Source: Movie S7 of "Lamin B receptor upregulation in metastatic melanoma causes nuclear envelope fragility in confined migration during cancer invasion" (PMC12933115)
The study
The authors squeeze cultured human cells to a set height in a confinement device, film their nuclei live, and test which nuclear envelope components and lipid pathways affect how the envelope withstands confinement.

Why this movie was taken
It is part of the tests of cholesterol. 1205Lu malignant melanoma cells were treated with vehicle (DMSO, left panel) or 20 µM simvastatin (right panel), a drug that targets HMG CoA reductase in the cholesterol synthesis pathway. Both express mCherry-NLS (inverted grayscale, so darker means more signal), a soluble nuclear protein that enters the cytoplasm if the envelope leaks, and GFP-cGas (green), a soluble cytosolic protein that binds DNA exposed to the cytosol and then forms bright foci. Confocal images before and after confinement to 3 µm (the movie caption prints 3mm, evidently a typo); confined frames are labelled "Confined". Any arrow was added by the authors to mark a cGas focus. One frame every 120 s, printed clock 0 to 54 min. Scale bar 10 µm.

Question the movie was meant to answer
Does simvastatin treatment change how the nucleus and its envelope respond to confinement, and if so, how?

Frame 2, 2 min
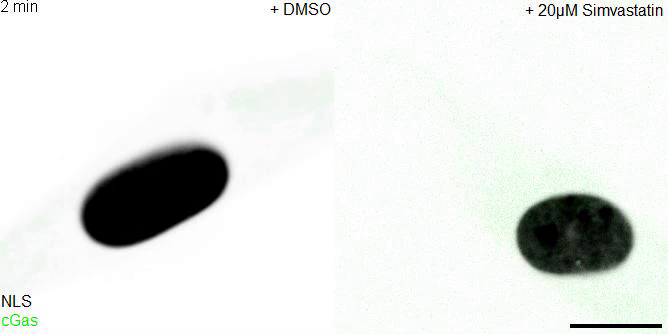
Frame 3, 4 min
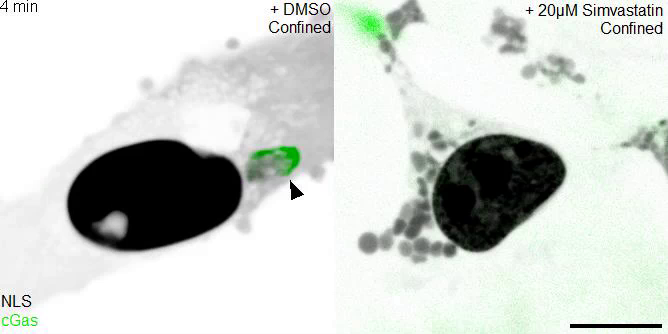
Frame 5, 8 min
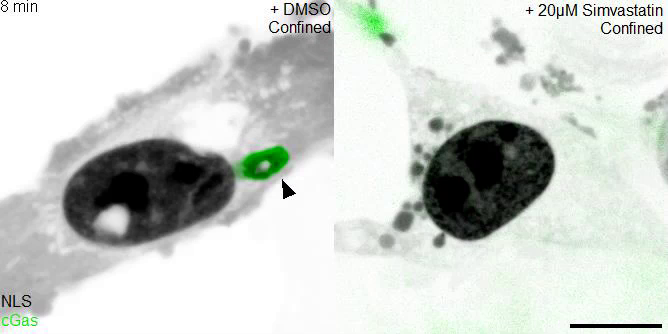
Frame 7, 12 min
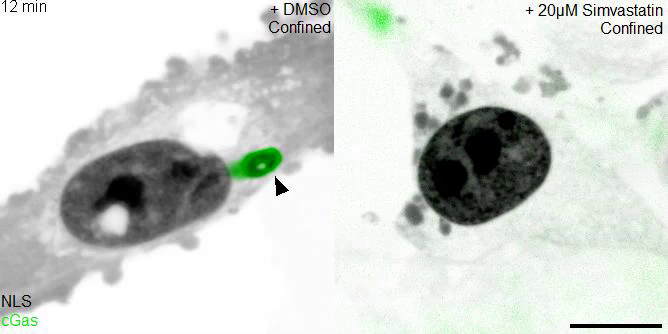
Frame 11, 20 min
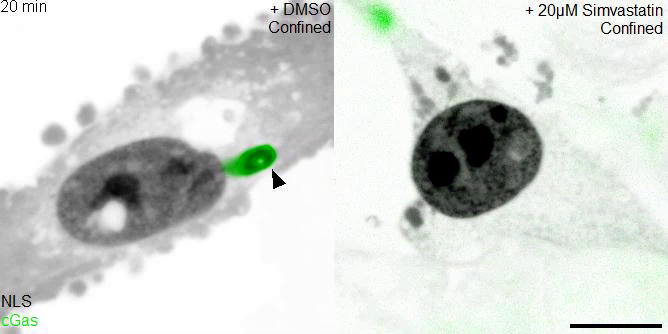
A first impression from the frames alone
NLS-rich bodies may be time capsules of an early leak that the treated nucleus resealed. Seen: in the first confined frame many round bodies hold clearly more mCherry-NLS than the cytoplasm between them and the nucleus, although the rim is smooth and lacks a cGas focus. Most fade or vanish over the next 15 min while faint cytoplasmic NLS rises. Established: importins can return leaked NLS cargo to a sealed nucleus, but cargo inside membrane-enclosed blebs or fragments cannot be recaptured. Inference: the envelope may have breached briefly between 2 and 4 min, blebs filled with NLS-rich cytosol, and the nucleus then resealed and re-imported the rest. Simvastatin would then favour fast repair or small breaches rather than resistance, which changes the answer to the movie's question. Alternatives are lysosomes (mCherry is acid-stable), bodies that existed before but were out of focus, and thickness differences.

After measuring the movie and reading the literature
Bodies in statin-treated cell resemble nuclear blebs
In the one statin-treated cell filmed, round bodies rich in a nuclear protein appear beside the squeezed nucleus before the cytoplasm fills; they resemble nuclear-envelope blebs seen in the paper's other movies, but no marker in this movie proves their origin.

What cannot be tested comes first. This movie has no membrane, DNA or lysosome marker, skips the 2 min in which the bodies form, and shows one simvastatin cell. The one compartment test available, exclusion of cytosolic cGas from the bodies, did not support a nuclear origin.

The bodies are real. None is present before confinement; in the first confined frame they cover 3990 px at level about 119, beside cytoplasm at 4-7 over a background of 3. They do not simply fade: total area drops, partly recovers, then drops again, and one tracked body holds its level for about 26 min before emptying.

The first reader's history, an early leak, blebs filled with leaked cytosol, then resealing and re-import, is not supported. It needs cytosol as bright as the bodies to be cleared in under two minutes. In the frames that exist, cytoplasm rises from near background and the nucleus never regains signal. In the DMSO cell, plasma-membrane blebs match cytoplasm. Later resealing remains open: upper-left cytoplasm falls after 10 min, and nuclear signal is clipped and integrates to a flat value up to then.

A better analogy lies in the paper's other movies. In 5 of 6 bleb-bearing S2 panels a bleb is there while cytoplasm is still near its starting level; the sixth, LBR siRNA, loses its bleb with no cytoplasmic rise. In the siLap2β cell the bleb grows more than tenfold with flat cytoplasm and collapses as cytoplasm fills. One PC-3 cell sends a beaded chain to a distant sphere, and one MβCD cell has separate bodies near nuclear brightness. One body here is teardrop-shaped against the nucleus. I infer, at about 65%, envelope blebs or fragments holding nucleoplasm. The authors document such blebs with membrane markers. Lysosomes and plasma-membrane blebs are not excluded.

Nor does a leak change the movie's answer. The authors score leak and chromatin spill separately and report fewer cGas foci with unchanged leak after simvastatin.

Against the source paper, what is left as new is narrow: many separate, lasting bodies in 2 of 2 cholesterol-depleted cells, visible in Fig. 5D,F but not commented on in the passages read. Similar bodies occur without drug, so no cholesterol effect can be claimed. Leak without cGAS foci and interphase nuclear budding are known.

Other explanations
A. Early breach, plasma-membrane blebs filled with NLS-rich cytosol, then resealing and re-import (first reader): about 8%. For: 2-min gap, smooth rim, no cGas focus, bodies contain as much cGas signal as cytoplasm, and upper-left cytoplasm falls after f6. Against: cytosol would have to fall from body level to near background in under 2 min before f3; cytoplasm rises rather than falls in f3-f6; nuclear signal never rises after f3. In the DMSO cell (1 cell, 2 frames) plasma-membrane blebs match cytoplasm (67 vs 63, 59 vs 56; its f5 value of 254 is a label artefact). Whether the nucleus reseals at some later time is NOT decided: after f7 nucleus and cytoplasm both dim, and leak, focus and bleaching cannot be separated.
B. Lysosomes or autophagic bodies holding mCherry, brought into the focal plane: about 14%. For: round, perinuclear, 48 h of statin, acid-stable mCherry, focus may differ before confinement. Against: absent in f1-f2; one large body empties within a few frames; look-alikes are seen leaving nuclei in other cells. Not excluded.
C. Plasma-membrane blebs of other kinds, or debris from this or other cells: about 13%; the likelier reading for clusters outside the outline.
D. Thickness or display effect: unlikely; bodies are sharp and far above adjacent cytoplasm.
The ER-lumen version is a sub-form of the best reading.

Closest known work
Nearest, opened: PMC12933115 (source). Same: NLS-filled envelope blebs under 3 µm confinement, shown with ER/ONM and INM markers. Left as new: only the number, distance and persistence of separate bodies in 1 simvastatin and 1 MβCD cell. PMC13661264 (opened, passages): confined zebrafish neural crest leaks NLS (about 5% nuclear loss) without BAF or cGAS foci, attributed to stretched pores; no NLS bodies in the passages read. PMC3206950 (opened, passages): interphase nuclear budding into cytoplasmic blebs gives detached lamin-negative micronuclei; DNA-filled and serum-induced, not confinement. Abstract only, not opened: PMC13761373 (nuclear blebs mostly form before rupture) and PMC10085788 (worm blebs rarely detach).

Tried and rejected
Early-leak-then-recapture: the cytoplasm and nuclear trends run the wrong way in f3-f6. cGas exclusion: came out against, or at best inconclusive for, a nuclear origin. Bleaching as the whole cause of body loss: one tracked body is flat for 26 min, though shrinkage could mask bleaching. My earlier statement that the nuclear decline proves a continuing leak is withdrawn: integrated nuclear signal is flat in f3-f6 and clipped. First nuclear segmentation failed progressively and was replaced. S2 automatic lists include arrowheads, plasma-membrane blebs and background; the emerin panel is excluded because it had detections before confinement, and the NUP93 panel also has one faint pre-confinement detection. PC-3 output was cut off after frame 180. One script crashed.

